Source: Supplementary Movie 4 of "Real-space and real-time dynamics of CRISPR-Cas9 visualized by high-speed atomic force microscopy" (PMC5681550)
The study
The authors use high-speed atomic force microscopy (HS-AFM), which scans a fine tip over unlabelled molecules in liquid, to film purified Streptococcus pyogenes Cas9 alone, with guide RNA, and with target DNA.

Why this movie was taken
It helps assign parts of the image to Cas9 domains. The protein is nuclease-inactive dCas9 with GFP fused at its N-terminus, pre-assembled with guide RNA and a 600-bp double-stranded DNA holding one target site, on APTES-treated mica at room temperature. The listed buffer has no magnesium. Colour is height, not fluorescence: dark is low, bright is high. The long thin strand is DNA. Green arrows mark GFP; magenta arrows, where present, are the authors' marks for the HNH nuclease domain. Two molecules are described, apparently shown one after the other, so the printed clock (seconds) probably restarts. Scale bar 10 nm in the first clip.

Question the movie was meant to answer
How is the complex oriented relative to the DNA, where is the GFP tag, and does any part of the complex change in shape or height over time?

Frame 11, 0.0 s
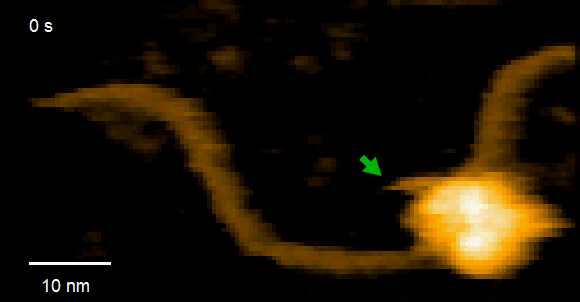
Cas9 is a bacterial nuclease that carries a guide RNA, recognises a short PAM sequence in DNA, then unwinds the adjacent duplex so the RNA can pair with one strand, forming an R-loop. Other structural work shows two lobes: a recognition lobe that holds the RNA-DNA hybrid, and a nuclease lobe with RuvC, the PAM-interacting domain and HNH, a mobile domain that must swing to its target strand to cut. Here both active sites are dead and the buffer lists no magnesium, so the complex should bind without cutting. GFP on the N-terminus, which lies in RuvC, serves as a landmark for the nuclease lobe.

At the start, dCas9-RNA is already seated on the DNA: a tall body interrupts the low, thin duplex, and one DNA arm leaves its lower side while the other leaves its upper side at a steep angle. Binding probably contributes to this bend, but surface adsorption could too. Two high peaks crown the body, though they cannot yet be assigned to domains. The marked GFP appears only as a low, thin spur beside the body, probably because it sways on its tether faster than the tip scans. The coming frames will test whether it, or any other part, moves.

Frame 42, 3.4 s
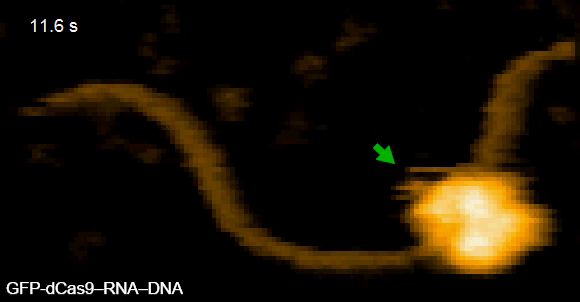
Over these 11.6 s by the printed clock, dCas9-RNA holds its target without sliding or letting go, and the GFP is the part that clearly moves. Low streaks, often only one or two scan lines thick, appear and vanish along the same flank of the body, between the two DNA arms, in a different pattern each time. A rigid domain would give a steady bump, so this supports the earlier idea of a tag swinging on a flexible linker, visible only on the scan lines that catch it. Its staying on one flank suggests that the N-terminus, and hence RuvC, faces that side.

The core keeps its two high peaks with a lower notch between them, and small outline and height differences are no larger than frame-to-frame flicker. No HNH swing can be claimed. Both DNA arms keep their exit points and the bend persists, as expected of a stable R-loop, though surface attachment probably helps hold them.

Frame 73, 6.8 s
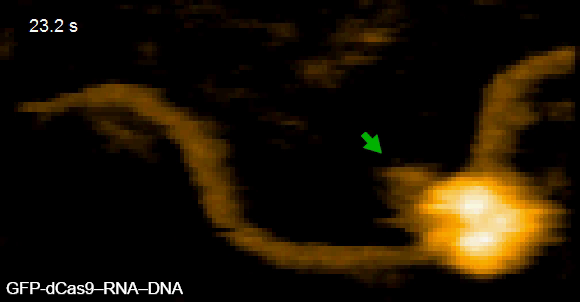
The GFP explores a wider space around its anchor and begins to rest between swings. At first it leaves only short streaks against the flank. From 17.2 s on the printed clock, broken streaks reach further out, about 10 nm from the body at 18.4 s, and alongside the upper DNA arm. In between, the tag gathers into low patches many scan lines thick: against the flank at 17.6 and 18.8 s, as a rounded lobe at the upper arm's base at 22 s, and more loosely at 23.2 s. Each patch means the tag slowed for part of a scan, probably by briefly touching the mica or the protein. This strengthens the tether reading. Such a reach also means the tag marks the N-terminus, and hence RuvC, only roughly.

The dCas9 core keeps its two peaks and central notch. The single tall line at 17.2 s is a scan disturbance, not a domain rising, and the broader outline away from the GFP afterwards comes with a slightly thicker-looking DNA arm, so it probably reflects the tip. Still no HNH movement can be claimed. The long DNA arm's far end curls inward at 20.4 s, jumps partway through the 21.2 s scan and recovers by 22.4 s, so this arm is only loosely held by the surface while dCas9 keeps its place on the DNA.

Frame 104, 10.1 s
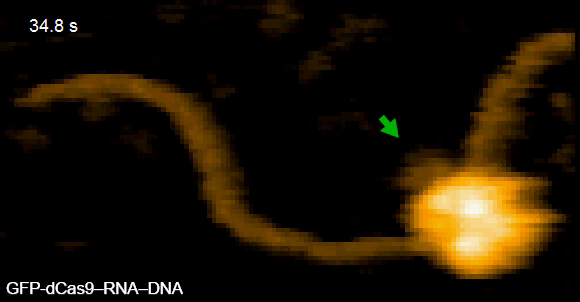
The GFP now shows itself as a whole folded domain on a long flexible link, and makes its widest swings so far. It appears as a compact globule separated from dCas9 by a clear gap at 23.6, 26.8, 29.6, 30 and 31.6 s on the printed clock, with its centre about 8-11 nm from the body's edge. Between these excursions it is back against the body or near it within a scan or two: a rounded lobe at 24.4-25.6 s, a patch at 27.2 s, a lobe at 30.4 s, a thin streak at 32 s. From 32.4 to 34.8 s it is only a faint patch near the upper arm's base. The linker is probably too thin and mobile to register across the gap; spanning it would take roughly 25 or more extended residues, so some of the chain next to the tag may be unfolded.

Five separations, each followed by a return to the same flank, argue strongly for one tethered tag rather than a cut-off GFP or passing contaminants. The alternation of globule and streaks suggests brief rests, probably on the mica, between fast swings.

The dCas9 core keeps its two peaks and its place on the DNA; its notch varies only within flicker, so no HNH movement is resolved.

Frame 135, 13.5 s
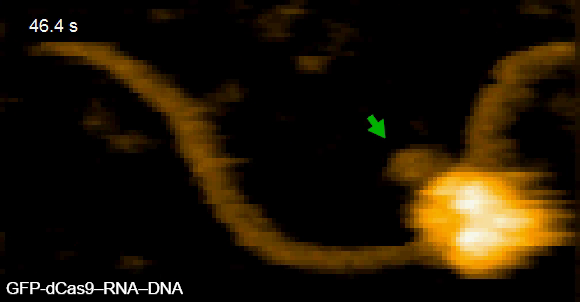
The GFP stays closer to dCas9 now and rests more often. In these scans its resting lobe lies within about 5 nm of the body's edge, where before it stood as far as 11 nm away. It reaches outward as a thin spur at 36.4 s on the printed clock, is a compact lobe by 37.2 s and in most scans until 41.6 s, and shrinks to a streak at 42.4 s. It returns as a round globule near the upper arm's base at 44.4 s, breaks into streaks again at 46 s, then sits further from that arm at 46.4 s. The repeated returns to one flank fit a tether with favoured, weak contacts. Its height is close to that of the DNA, fitting GFP's barrel, roughly 2-3 nm across.

The long DNA arm's outer half flips between two paths while its entry into dCas9 holds. It is arched until 43.2 s, straighter from 43.6 s, arched again at 45.2-45.6 s, and straighter once more at 46 s. Probably a weak surface contact breaks and re-forms, leaving the R-loop anchored.

The core keeps its two peaks. Ragged lines opposite the GFP lengthen from 44 s, but they lie on the side where tall features smear in this scan, so poor tip tracking could explain them and HNH movement remains unproven.

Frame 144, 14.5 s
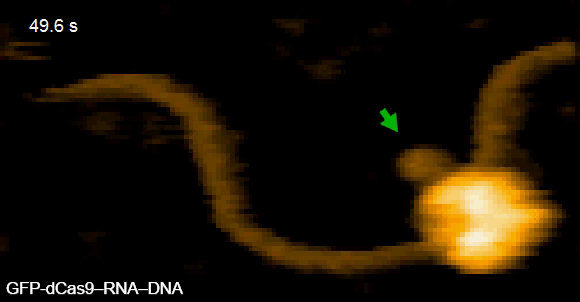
The GFP makes one brief move inward and then settles into its steadiest rest so far. At 46.8 s on the printed clock it broadens against dCas9, and by 47.2 s it is only a low shelf on the body's edge. At 47.6 s it projects again, and it stays a compact globule near the upper DNA arm's base through 49.6 s. Its return to almost the same place suggests a favoured, weak contact with the mica or protein within the linker's reach.

Between 46.8 and 47.2 s the long DNA arm's outer half snaps back from its straighter path into the arch and stays arched. This is its second return, as expected if weak surface contacts form and break. The arm's entry into dCas9 does not follow, so the target stays anchored.

The core keeps its two peaks, while the ragged extension opposite the GFP fluctuates and ends at a blunter point. That fits poor tip tracking, although a mobile domain there remains possible; HNH is still unassigned.

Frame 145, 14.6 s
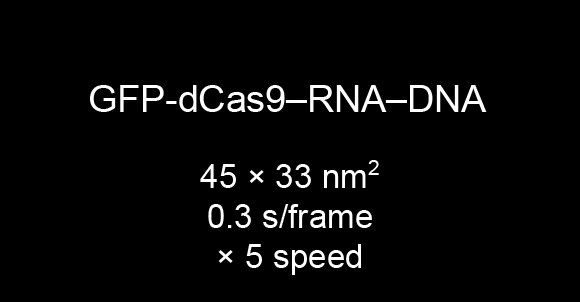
The first complex's record ends here with dCas9 still on its DNA and the GFP still resting on the same flank. A title card replaces the image, so the disappearance is not dissociation. Over about 50 s this molecule showed stable target binding, a wandering N-terminal tag and loosely held DNA arms, but no resolvable domain swing in the core.

The card announces the same kind of complex, presumably the second molecule described, in a 45 × 33 nm field at 0.3 s per scan. A 600-bp duplex is about 200 nm long, so only the DNA near the target can fit. This molecule will test whether the GFP's flank and the two-peaked core are general features or depend on how one complex landed on the mica. In other single-molecule work, HNH changes position within milliseconds to seconds and needs divalent ions to dock fully for cutting, so here only its slower, partial movements may be visible.

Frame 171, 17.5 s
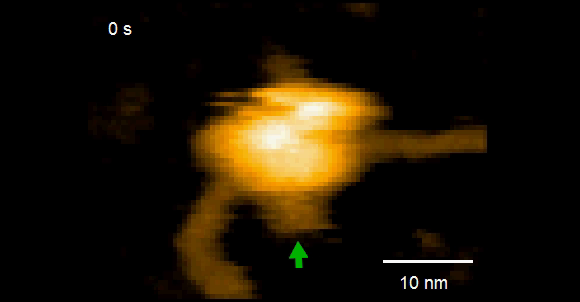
A second complex, with its clock back at 0 s, repeats the basic arrangement: dCas9-RNA sits on its target, with one DNA arm leaving almost straight and the other curving away from a different side. This is a new molecule, so differences from the first are not changes over time. The marked GFP is a low lobe, about as high as the DNA, against the edge of dCas9 and again between the two arms. That supports the tag's flank, and roughly RuvC's side, being a property of the complex. Similar landing on the mica could also contribute.

The core again carries two high peaks, here with a groove running toward the straight arm and a broad, slightly lower shoulder on the GFP side. The groove might separate lobes or domains, but one scan cannot assign them. Opposite the GFP, a low patch and ragged streaks could be a mobile part of the complex, loose nucleic acid or poor tip tracking. HNH is not yet marked.

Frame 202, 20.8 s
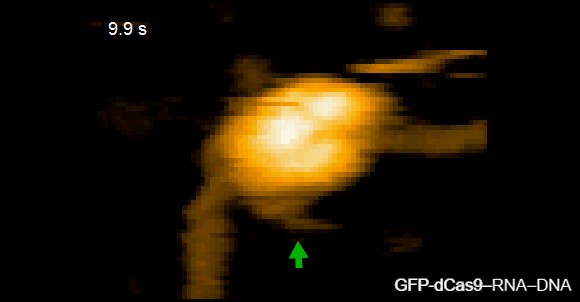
The second complex holds its target while its flexible parts move around a stable core. The GFP stays on the flank between the DNA arms for these 9.9 s, mostly as a ragged lobe against dCas9. At 3.9 s it all but vanishes, and at 4.2 s it stands as a separate globule with a clear gap before rejoining the body by 4.8 s; at 5.4 s a low streak again lies clear of the edge. So this tag too swings on a flexible link, though less widely than the first molecule's, probably because contact with dCas9 or the mica restrains it.

The curved DNA arm keeps changing course: its hook is gone by 0.9 s, partly returns at 3-3.6 s, gives way to an outward slant near 5 s, and the arm ends nearly straight, while both arms keep their entry points. The duplex is loose but the R-loop anchored. The elongated object above the straight arm at 9.6 and 9.9 s could be a distant DNA segment drifting past, but its shape changes between the two scans and it cannot be identified.

The core's two peaks and GFP-side shoulder hold steady from scan to scan. Opposite the GFP, by contrast, a notch in the shoulder opens and fills repeatedly, far more than the other edges change. That could be a mobile domain such as HNH, though the tip may disturb it. The low patch beyond persists, so it is not merely scan noise; guide RNA or surface debris could produce it.

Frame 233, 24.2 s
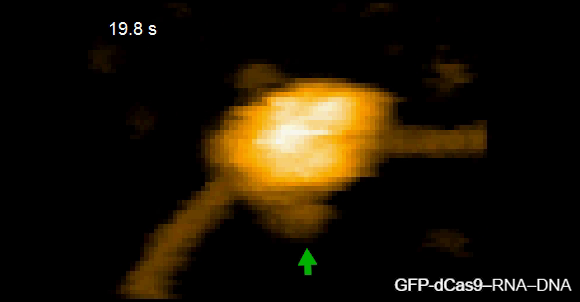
The dCas9 core briefly loses its usual shape, in an episode the authors mark as HNH fluctuation. In all four scans from 12.6 to 13.5 s, the peak nearer the marked flank, which lies roughly opposite the GFP, drops and its outline dissolves. The groove toward the straight arm fills, and bright streaks trail from the body. The marked edge itself reads higher and broader, not cut back. By 13.8 s both peaks and the groove are back. The straight arm and the mica keep their normal height, so this is not a general change in imaging. An HNH that came loose, and that the tip could no longer trace steadily, would explain it; a particle caught between tip and protein remains possible. In the same study's film of untagged Cas9-RNA-DNA, marked HNH episodes look similar, with a peak lost and then restored, which favours the HNH reading. Smaller notching at this edge recurs before and after.

The long DNA arm hangs nearly straight at 9.9 s, hooks or bows until 15.6 s, then swings away from the GFP by 15.9 s and stays slanted through 19.8 s. Both entries hold, so the R-loop is probably intact. The angle between the arms therefore is not fixed by dCas9 alone; thermal motion and changing surface contacts probably reset it.

The GFP stays on its flank, smearing into thin streaks at 12 s and gathering into a rounder lobe by 19.8 s. The elongated object is gone by 10.2 s, but faint material lies above the straight arm again at 16.8-19.2 s and touches it at 18 s, so something loose remains nearby.

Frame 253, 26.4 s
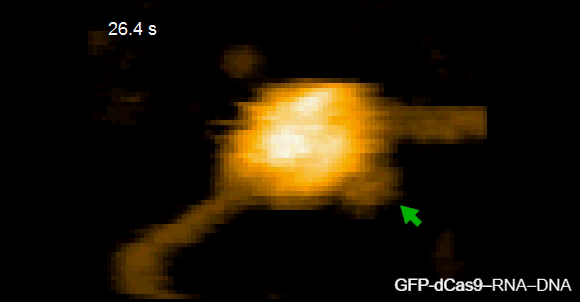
The whole complex changes posture in one step. Between 20.1 and 20.4 s on the printed clock, the line joining the two core peaks turns by roughly 15-25 degrees, the core becomes less elongated, and the groove toward the straight arm grows shallower. By 20.7 s the straight arm lies about 2 nm further from the GFP side, and the long arm has swung outward and curved into a hook. The new arrangement lasts to 26.4 s, and both arms still enter dCas9. The straight arm's width does not change, so a blunted tip is not the cause. Probably the complex pivoted or tilted on the mica, as a weak surface contact gave way or the tip nudged it; a domain rearrangement could contribute, because a simple rotation does not fully reproduce the new outline.

The GFP moves with this turn and also swings on its own. It spreads toward the straight arm at 20.7 s, draws back by 22.2 s, leaves only thin streaks at 24 s, as if moving faster than the tip can trace it, and ends as a rounded lobe at the corner near the straight arm at 26.4 s. Its shift is therefore partly the body turning beneath it, and the tag still marks RuvC's side only roughly.

On the HNH-marked side, dCas9's edge is ragged in many scans from 20.4 s on, with notches at 21.6 and 25.2 s, while two peaks remain in their new alignment. The core-wide streaking of the marked HNH episode does not return, so a mobile HNH is plausible here but not shown. The low patch beyond now often stands as a separate globule, still unidentified.

Summary\ndCas9 uses its guide RNA to find and unwind a matching DNA site, and its dead nuclease sites let it hold that site without cutting. Both complexes were already bound when filming began, so target search and R-loop formation were not seen. In the first (0-49.6 s on its clock), dCas9 kept its place and its two high peaks. The N-terminal GFP appeared as streaks at first, as if moving faster than the scan. It stood as a separate globule up to about 11 nm from the body at 23.6-31.6 s, returned to the same flank each time, and rested near one DNA arm at 47.6-49.6 s. That complex's long DNA arm flipped between two paths at 43.6-47.2 s. The second (clock restarted, 0-26.4 s) repeated this arrangement, with GFP briefly detached from the body at 4.2 s. At 12.6-13.5 s, where the authors mark HNH, the core's usual two-peak pattern dissolved and then returned. The long arm swung outward at 15.9 s. At 20.4 s the core turned and became rounder, and both arms were displaced by 20.7 s while still entering dCas9.

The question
The movie answers partly. Orientation is clear: dCas9 interrupts the duplex, one arm leaves each side, and the arms meet at an angle that varies (second molecule, 9.9, 19.8 and 26.4 s). GFP position is fairly clear: it sits on the flank between the arms in both molecules (34.8 and 49.6 s; 9.9 and 26.4 s), placing the N-terminus and RuvC roughly there, within the reach of a long tether. Shape and height do change over time, but only in the second molecule's core: a reversible episode of about 1 s on the HNH-marked side (12.6-13.5 s) and a lasting step at 20.4 s. The first fits a loosened HNH, whose assignment rests on the authors' mark and on similar episodes in untagged Cas9; the second is probably a pivot or tilt of the whole complex.

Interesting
First, GFP alternates between fast motion and rests, and in the first molecule it repeatedly stands 8-11 nm away and comes back. This probably reflects a long flexible link and weak contacts with mica or dCas9. I am fairly sure of the excursions and rests but not of what holds the tag; vary linker length, salt and surface coating, and compare reach and dwell times.

Second, the marked HNH episode loses one core peak and restores it within about 1 s, without magnesium. In other work, HNH cannot fully dock without divalent ions but does move between conformations (PMC5547770). I am moderately sure that HNH loosened, because tip interference could streak the image too; image an HNH-deleted dCas9 under the same conditions, and repeat at lower force and with magnesium.

Third, the second complex turns by roughly 15-25 degrees within one scan at 20.4 s while both DNA entries hold. It probably pivoted on the surface rather than rearranged its domains. I am moderately sure, because a rotation alone does not fully explain the new outline; image at lower force and on other surfaces, and check by FRET in solution whether the angle between the arms varies.

